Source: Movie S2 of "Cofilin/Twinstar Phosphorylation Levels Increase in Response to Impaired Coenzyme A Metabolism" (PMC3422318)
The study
The authors use RNAi in cultured Drosophila S2 cells to lower dPANK/Fbl, the pantothenate kinase that catalyses the first step of coenzyme A (CoA) synthesis, and examine cell shape and actin. Cells are plated on concanavalin A, a coating used to induce S2 cells to flatten and spread.

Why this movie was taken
It is one of four live recordings comparing control and dPANK/Fbl RNAi cells, each with or without pantethine in the medium. Here the cells received dPANK/Fbl RNAi plus pantethine, a compound that earlier work used to restore CoA levels when dPANK/Fbl is low. Single panel, phase contrast, no fluorescent marker, so actin is not labelled. Inverted Zeiss confocal microscope, 63× glycerol-immersion lens, glass-bottom dish; one frame every 20 s for 20 min (60 frames). The time between plating and the first frame is not stated for this movie. No clock or scale bar is visible in the frames supplied.

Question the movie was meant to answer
What shapes do these cells have on concanavalin A, and how do their edges behave over 20 min?

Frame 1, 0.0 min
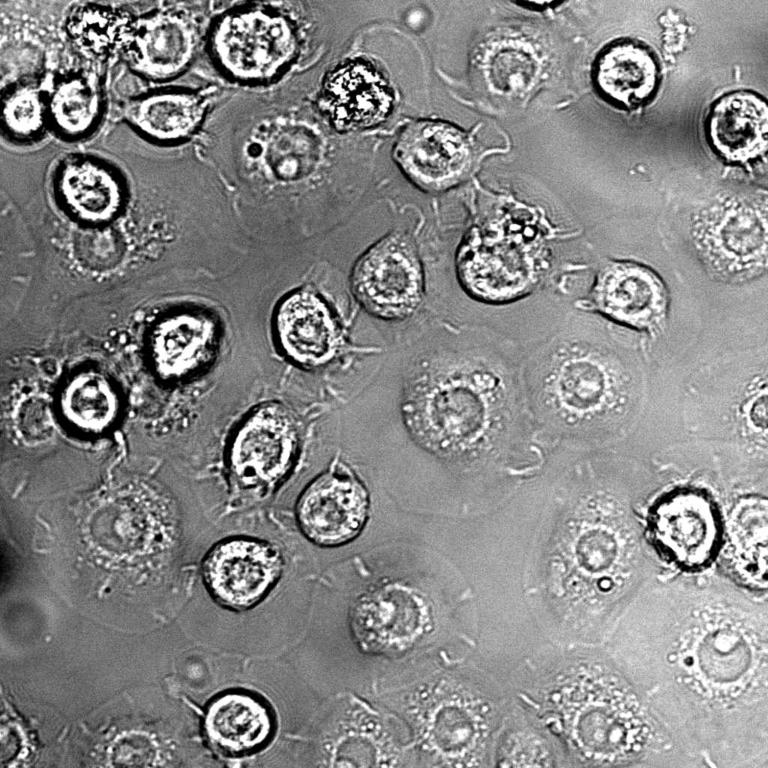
These are Drosophila S2 cells, hemocyte-like cells that are normally round and loosely attached. Concanavalin A binds sugars on their surface and holds the membrane to the glass. In other S2 work, Arp2/3- and SCAR-dependent actin assembly then pushes out a thin lamella all around the cell, while actin flows back toward the thick centre that holds the nucleus and organelles. Here RNAi targets dPANK/Fbl, which phosphorylates pantothenate to start CoA synthesis. Pantethine probably supplies CoA by a route that bypasses this step, so the movie probes whether supplemented cells can spread and keep active edges.

The population is mixed. Many cells are well spread: a pale nuclear disc sits in a ring of granules and vesicles, surrounded by a broad lamella so thin that its margin is barely visible. Others remain domed and strongly refractile, and several are teardrop-shaped or carry thin processes. Short curved lines near the faint margins are probably ruffles or folds, though some could be retraction fibres. A few coarse, dark, granular cells may be dying. One frame cannot show whether the domed cells are still spreading, retracting or stably round, nor does it measure CoA or actin; edge behaviour must come from later frames.

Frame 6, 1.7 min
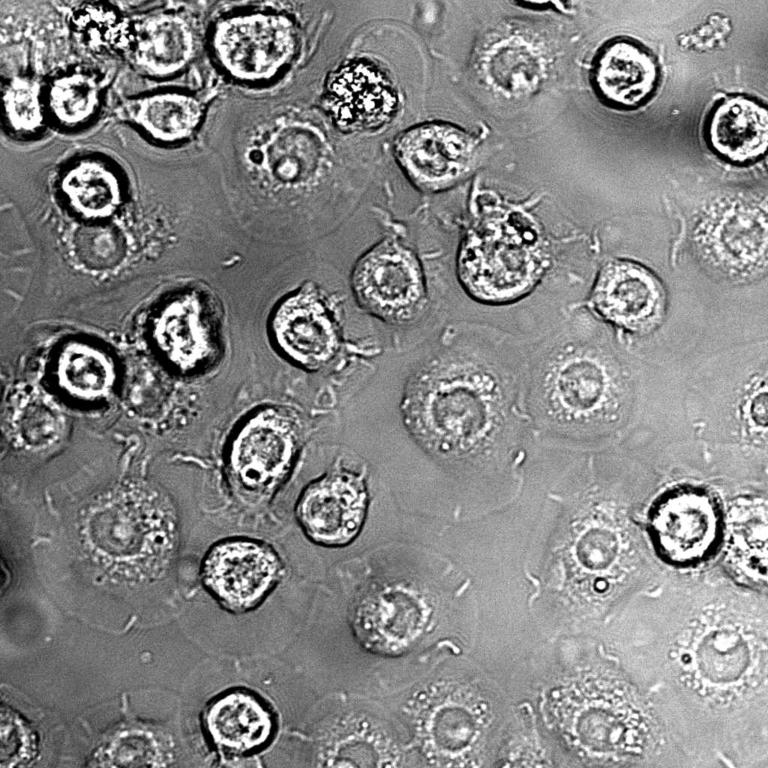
The spread cells hold their overall footprint while parts of their edges give way and ruffle. The central spread cell shows this best: a hooked fold that starts at its margin moves inward by about a quarter of the lamella's width by 1.7 min and contracts to a short bar, so this sector of edge probably lifts and is drawn back. Its nucleus and granule ring stay put. A fold in the open lamella between the domed cells arises by 0.3 min, lengthens into a wave by 0.7 min and is a short remnant by 1.7 min. Such turnover favours ruffles over retraction fibres, which would usually stay anchored. Arp2/3-driven assembly and inward actin flow probably drive it, although actin is unlabelled here.

The thick cells are active too. One loses its long hooked process, and the large vacuolated cell raises a looped protrusion by 0.7 min whose limbs draw together. The far-left domed cell, lying over spread neighbours, shifts by more than half its body width without flattening; it may lack free concanavalin A beneath it.

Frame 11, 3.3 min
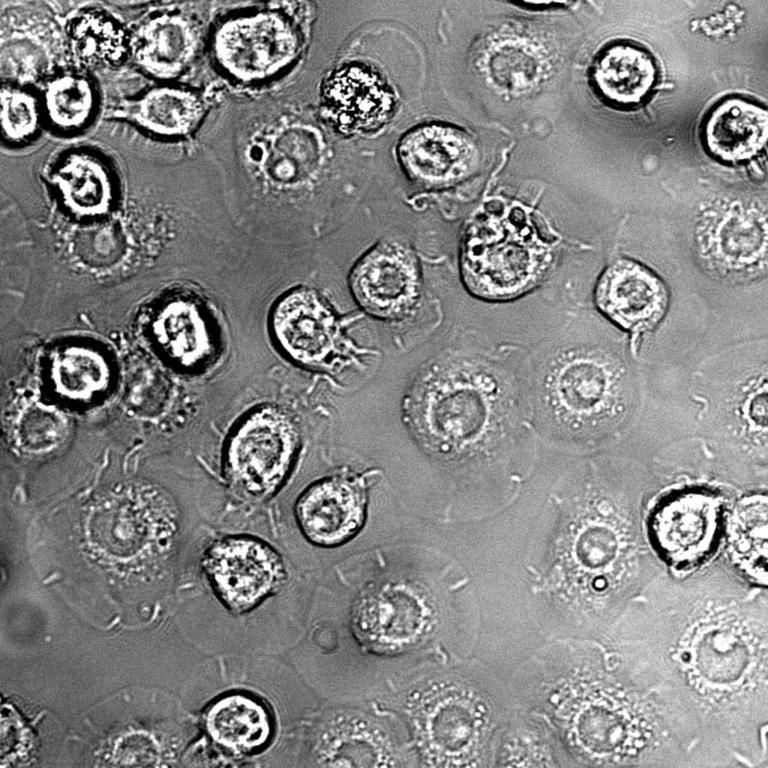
The spread cells now rebuild edge that had given way. In the central cell a faint new margin appears outside the withdrawn fold by 2.7 min, while the fold shrinks to a dot, so the lamella loses and regains ground within a stable overall footprint. The large spread cell's lower margin creeps outward over the same interval. Between the domed cells, the lamella whose earlier fold had dwindled raises a new, longer one by 2.7 min, which is gone at 3.0 min. Renewed Arp2/3-driven assembly probably pushes these edges out again.

The thicker cells remodel without flattening. A smooth domed cell puts out two short spikes, another draws out a pointed corner, and a rounded cell's basal processes resolve into one short tail. Such processes could be actin-rich protrusions or tethers left where membrane pulls back.

The vacuolated cell's apical loop narrows to enclose a round, dark space by 2.0 min, and that space stays as a compartment at the cell edge. This sequence fits ruffles closing around medium to form a macropinosome; only a fluid tracer would prove uptake. So poor spreading here does not mean an inactive cortex.

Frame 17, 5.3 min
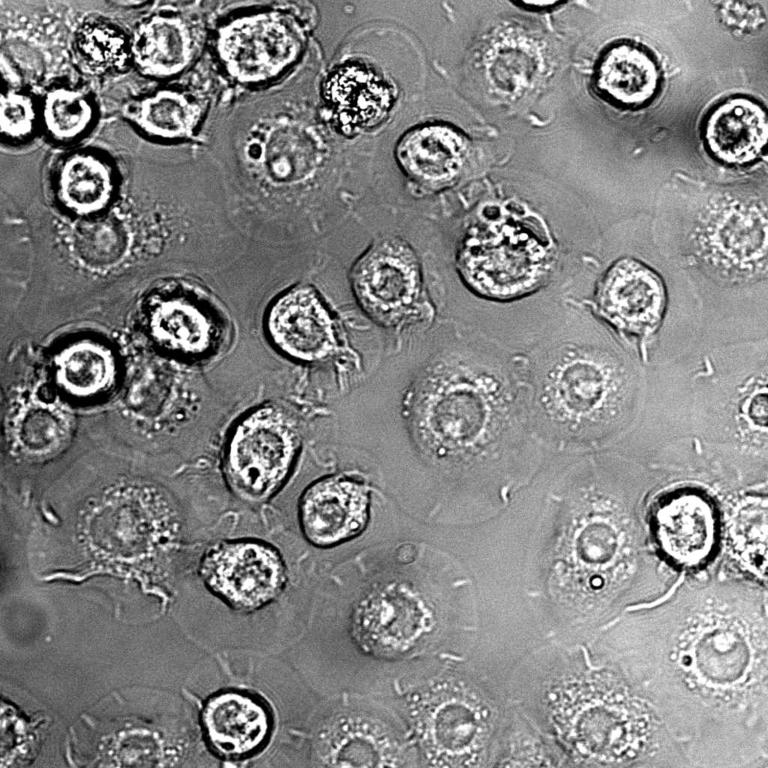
The large spread cell, beside the pointed granular cell, withdraws the lower part of its lamella while its nucleus and granule ring stay in place. Its margin thickens into a fold at 4.0 min, and from 4.3 min that fold sweeps inward, nearing the granule ring by 5.3 min. At 4.7 min no margin is left outside the fold, so the edge itself has lifted and been drawn back; a plain ruffle riding on an attached sheet would leave the margin behind. By 5.3 min a narrow, faint rim begins to form ahead of it, as if new actin assembly were already pushing out a replacement. Loss of adhesion, actomyosin pull and retrograde flow could all move the fold inward.

Several thicker cells pull in processes and round up. The upper-left teardrop cell's long arms shorten to a stub, a nearby domed cell loses its corner, and the vacuolated cell loses its spikes but keeps its vacuoles. By contrast, the small tailed cell keeps its tail and gains a side process. A long strand beneath another domed cell, clear by 5.0 min, may be a tether or a neighbour's folded margin.

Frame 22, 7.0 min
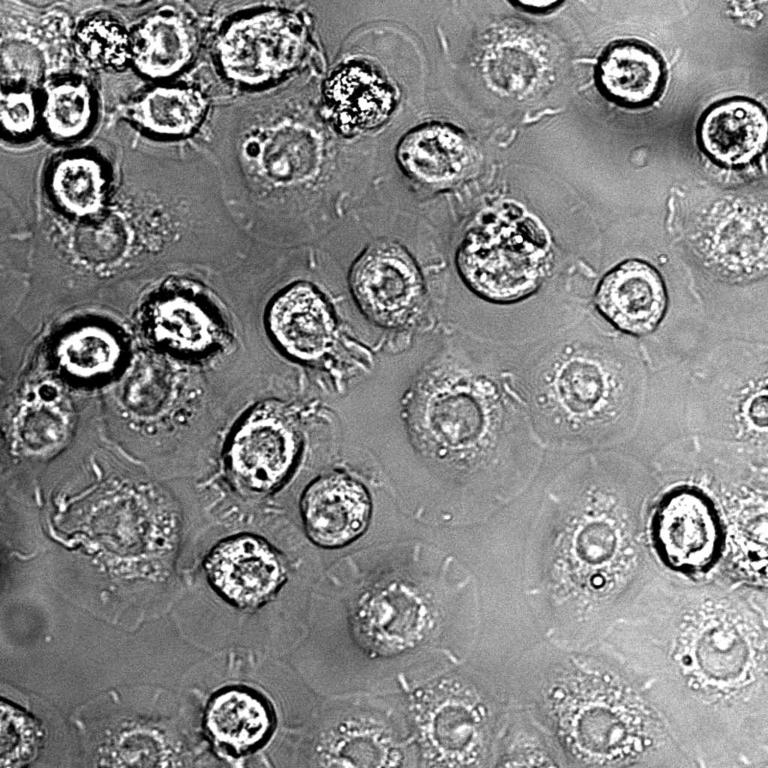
The large spread cell rebuilds the lamella it had withdrawn while its fold is carried around the perimeter. A faint new margin lies outside the vacated lower region from 5.7 min and moves steadily outward, recovering nearly half the lost ground by 7.0 min. This advance is several times slower than the withdrawal, as expected of assembly-driven protrusion following an abrupt loss of attachment or tension. Meanwhile the fold strengthens along one flank from 6.0 min and by 7.0 min presses, thick and kinked, against the granule ring, so retraction has probably spread sideways. Two other spread cells also raise new marginal folds.

The thicker cells diverge. The small cell below the tall oval one loses its hooked process and becomes smooth, and the pointed granular cell loses corners, consistent with cortical tension outcompeting weak adhesions. The tailed cell keeps its tail, which only fades to a faint line, and its side process weakens. Another cell extends a brush of longer basal processes. The strand beneath the domed cell fades by about 6.0 min, making a transient fold or a released tether more likely than a lasting anchor.

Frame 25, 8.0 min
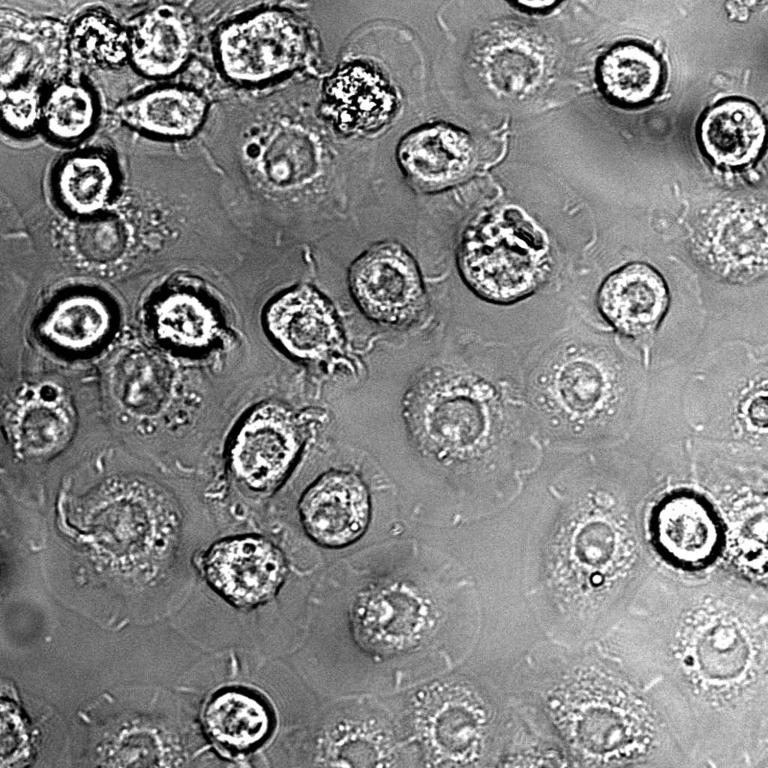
The large spread cell keeps extending its rebuilt lower lamella while its flank fold persists. The faint lower margin has moved outward again by 8.0 min and is close to its former position, so the earlier withdrawal was local and reversible. The thick, kinked fold straightens into a smooth arc but stays anchored at one end against the granule ring, as if membrane were still held under tension there.

The thicker cells change shape without truly spreading. The far-left domed cell draws a point from 7.3 min and shifts by more than half its body width within a minute, uncovering more of the cell beneath, so it is probably pulling on an off-centre attachment. The oval cell above the vacuolated cell extends a one-sided, thin flap with a curled edge, the nearest any thick cell has come to local spreading. Elsewhere, the brush of basal processes shortens into curled stubs, while the tailed cell rounds its body and its faint basal tail becomes clearer again. Protrusion and retraction thus proceed independently in neighbouring cells.

The vacuolated cell's round compartments give way to larger, elongated profiles; fusion is possible, but so is a focus change.

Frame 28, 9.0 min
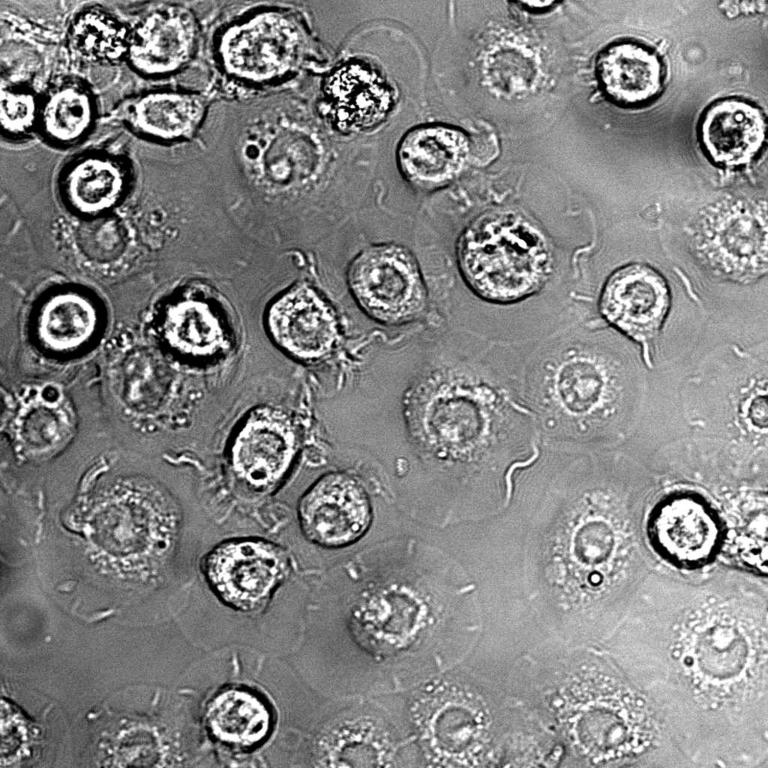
The central spread cell now begins to withdraw the right side of its lamella. Its margin carries only a faint wave at 8.0 min, a short curved fold by 8.7 min and a long, wavy one by 9.0 min, by which time that stretch of edge has moved visibly inward while the nucleus and granule ring stay in place. Slack in a detaching edge would buckle this way; local actin assembly may also lift the membrane.

The large spread cell's flank fold shortens and curls. One end stays fixed at the granule ring, and by 9.0 min the fold doubles back beside it, so membrane is being gathered into a hook that could enclose medium.

The thick cells still fail to flatten. The domed cell that had drawn a point blunts it by 8.3 min and is round by 8.7 min, as expected if an attachment let go and cortical tension restored a sphere. The oval cell's flap loses its curled edge and condenses into a compact lobe, so its local spreading stalls. By contrast, the rounded cell with a basal tail tapers into it, suggesting traction on a persistent anchor.

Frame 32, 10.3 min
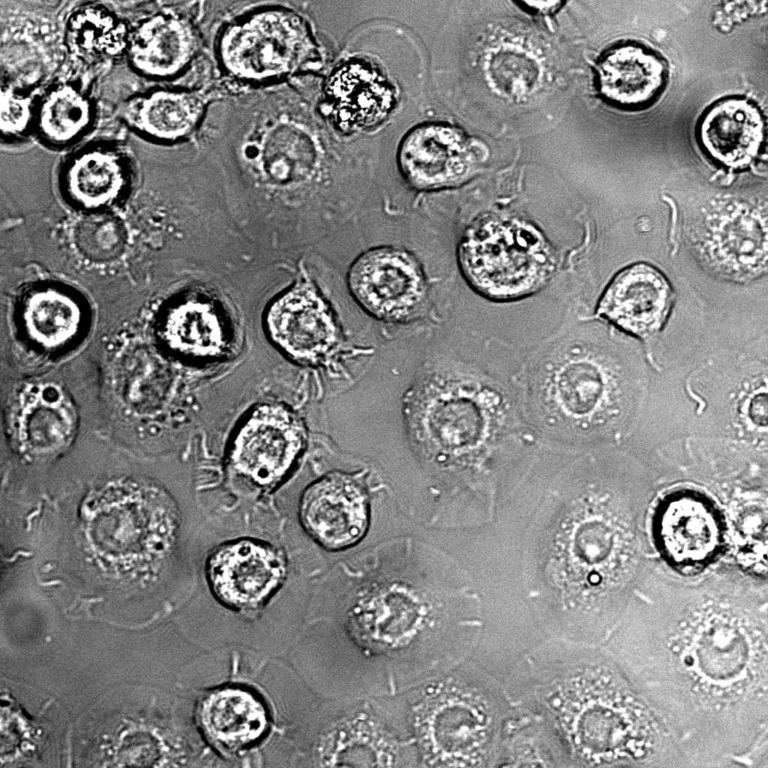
The central spread cell completes a local retraction and starts to repair it. Its folded edge sweeps inward at 9.3 to 10.0 min and leaves a notch: the neighbouring lower margin stays out, ending in an abrupt step where the withdrawn sector begins. By 10.3 min the fold has faded near the granule ring and a faint new margin is already crossing the gap. Such a sharp boundary suggests that attachment or tension fails sector by sector.

The large spread cell's curled fold closes against its granule ring. The hook becomes a loop by 9.7 min, and at 10.3 min an elongated, dark compartment lies exactly there. It is probably a macropinosome, since in other cells closing ruffles take up fluid in this way (PMC8355319), though uptake is not labelled here.

The thick cells pull on shifting attachments. One smooth domed cell jumps sideways within 20 s, then nearly stops, which fits release of a tether under tension better than steady crawling. The tailed cell keeps a fainter basal tail but draws out a second corner. The oval cell now tapers into its lobe. The vacuolated cell's elongated profiles look rounder again, weakening the case for fusion.

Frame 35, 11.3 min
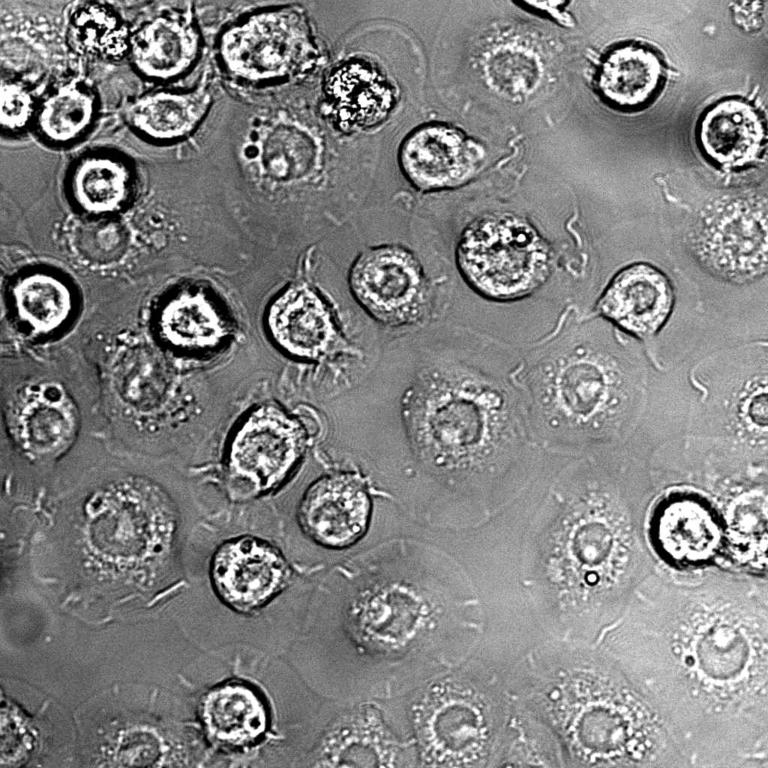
The central spread cell refills its notch. The new margin that appeared in the gap advances until it joins the intact lower edge, and by 11.3 min the angular outline has become a smooth arc at nearly its former position. Regrowth thus takes about 1 to 2 min, probably by renewed actin assembly at the edge.

The large spread cell keeps the compartment that formed where its fold closed; from 10.7 min it shortens from an elongated to a more oval profile beside the granule ring, as an internalised, relaxing vacuole would. The same cell raises new straight folds along its lower margin by 11.3 min.

The thick cells still pull without flattening. The domed cell at the far left moves about a third of its body width, slowing by 11.3 min, and keeps a corner on its lower side, perhaps an attachment resisting the pull. The tall cell with side processes raises a curled flap at one end and a pale lobe at the other by 11.3 min, its clearest local protrusion so far. The oval cell draws its lobe closer to its body while a wavy fold appears beyond it.

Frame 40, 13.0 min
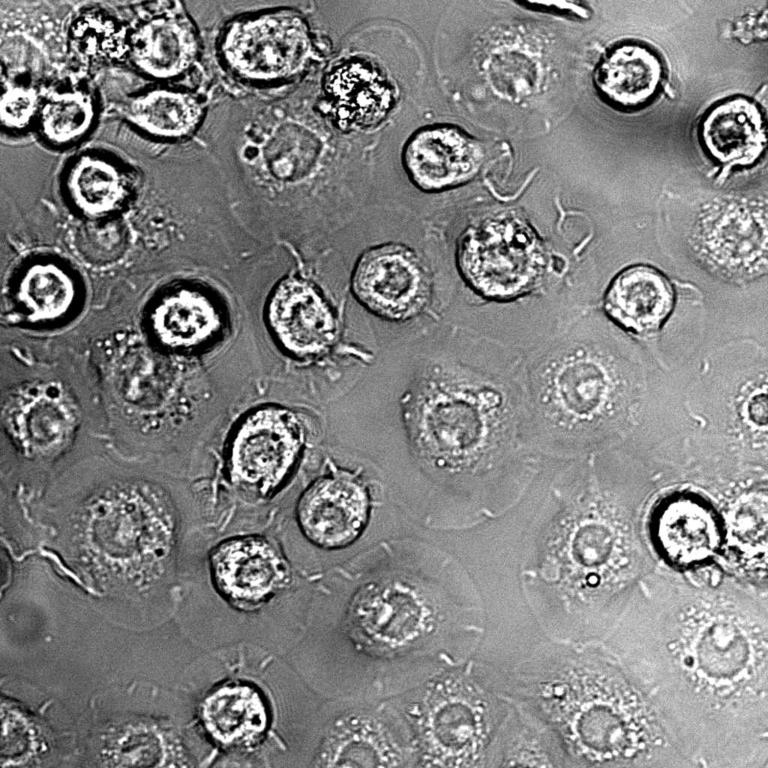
The large spread cell withdraws the same lower flank for a third time. Its straight folds give way to a kinked ruffle at 12.0 min, which thickens into a long wave by 12.3 min and then moves inward, taking the margin with it; by 13.0 min a faint margin again lies outside its lower end. The adjoining lower edge stays out, so the event remains local. Earlier withdrawals of this flank began near 4 and 8.5 min, which makes recurrence at intervals of minutes likely. The compartment beside its granule ring shrinks, as a macropinosome losing fluid would, although defocus could contribute.

The thick cells lose local protrusions without flattening. The tall cell's pale lobe disappears and its curled flap fades. The two-cornered cell rounds up by 13.0 min, consistent with attachments yielding to cortical tension. The far-left domed cell's corner becomes a short, blunt stalk from 12.3 min, while the oval cell's lobe pales and a long, hooked fold extends from it.

The fold beside the vacuolated cell curls at 11.7 min and closes into a small ring at 12.0 min, which draws toward the cell edge by 13.0 min. This fits a forming macropinosome.

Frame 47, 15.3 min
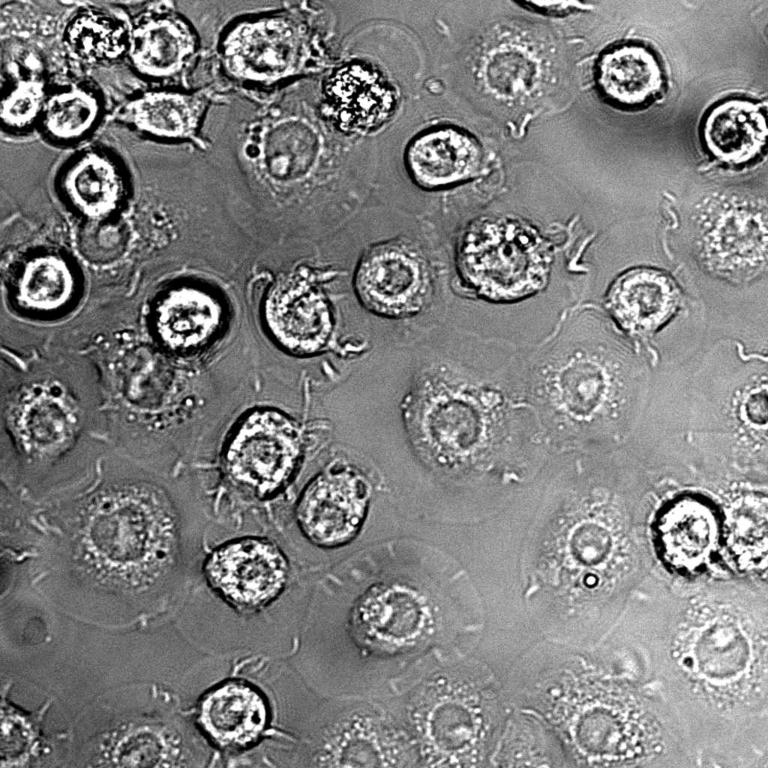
The central spread cell withdraws and begins to replace another stretch of edge. A long wavy fold spans its lower margin by 13.3 min, moves inward and shortens by 14.0 min, and remains as a compact remnant near the granule ring; by 15.3 min a faint new margin lies well outside it. The nucleus stays put. The large spread cell's flank wave disperses while its new margin advances to a smooth, full arc, and the open lamella between the domed cells ruffles once more, fading by 15.0 min.

The thick cells redistribute protrusions without flattening. The far-left domed cell loses its stalk and rounds up, whereas the teardrop cell gains a forked corner that persists from 14.0 min, suggesting added anchors under tension. The oval cell resorbs most of its lobe. A neighbouring thick cell's apical process gives way to wavy folds, then a curled flap along its flank, probably a ruffle travelling sideways.

The vacuolated cell takes its ring into its own outline: by 13.7 to 14.0 min it is a dark compartment at the cell edge, then flattens by 14.7 min. This strengthens the case for uptake, although the compartment may have collapsed or left focus.

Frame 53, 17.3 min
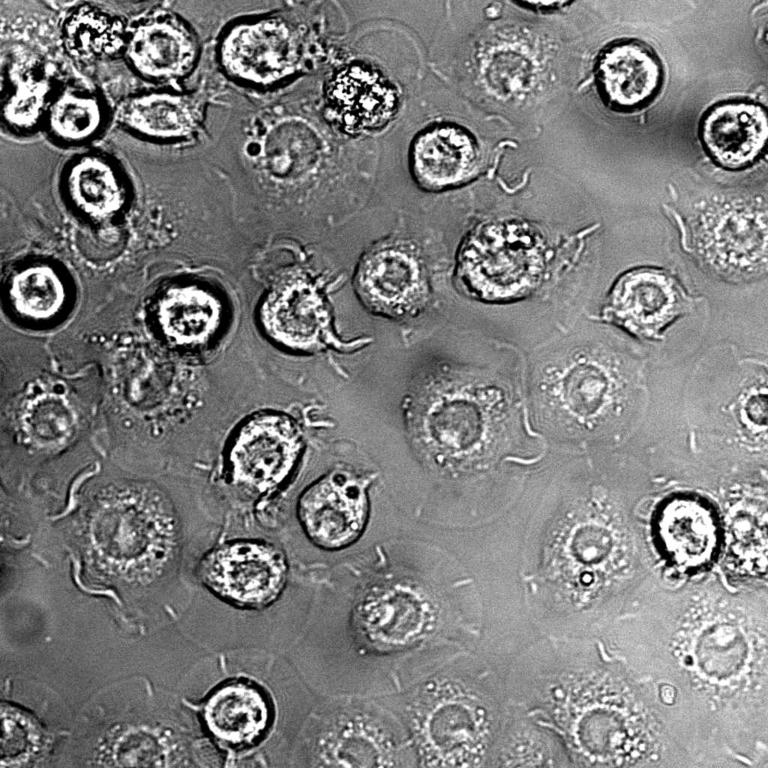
The spread cells keep retracting and regrowing the same margins late in the recording. The large spread cell raises a long wavy fold along its lower margin by 16.3 min, and by 17.3 min this has moved inward and broken into shorter kinked segments, the fourth withdrawal of that flank at intervals of roughly 3 to 5 min; another fold strengthens on its upper flank by 17.0 to 17.3 min. The central cell restores its lower margin, pushes out a small rounded sector at its side, then grows a long, hooked fold there by 17.3 min. Both keep their nuclei and granule rings in place. Alternating assembly-driven protrusion and loss of adhesion or contraction would give this rhythm.

The thick cells still trade attachments. The tailed cell that had rounded up stretches a tail and side process, then shortens into a many-cornered shape. The far-left domed cell shows a brief corner, then rounds up and shifts slightly. A thick cell beside it raises a thin, curled flap from 16.7 min, and curved folds lie beyond the oval cell's withdrawn lobe. The small smooth cell below the tall one gains two large, dark, round compartments from about 16.0 min, possibly macropinosomes.

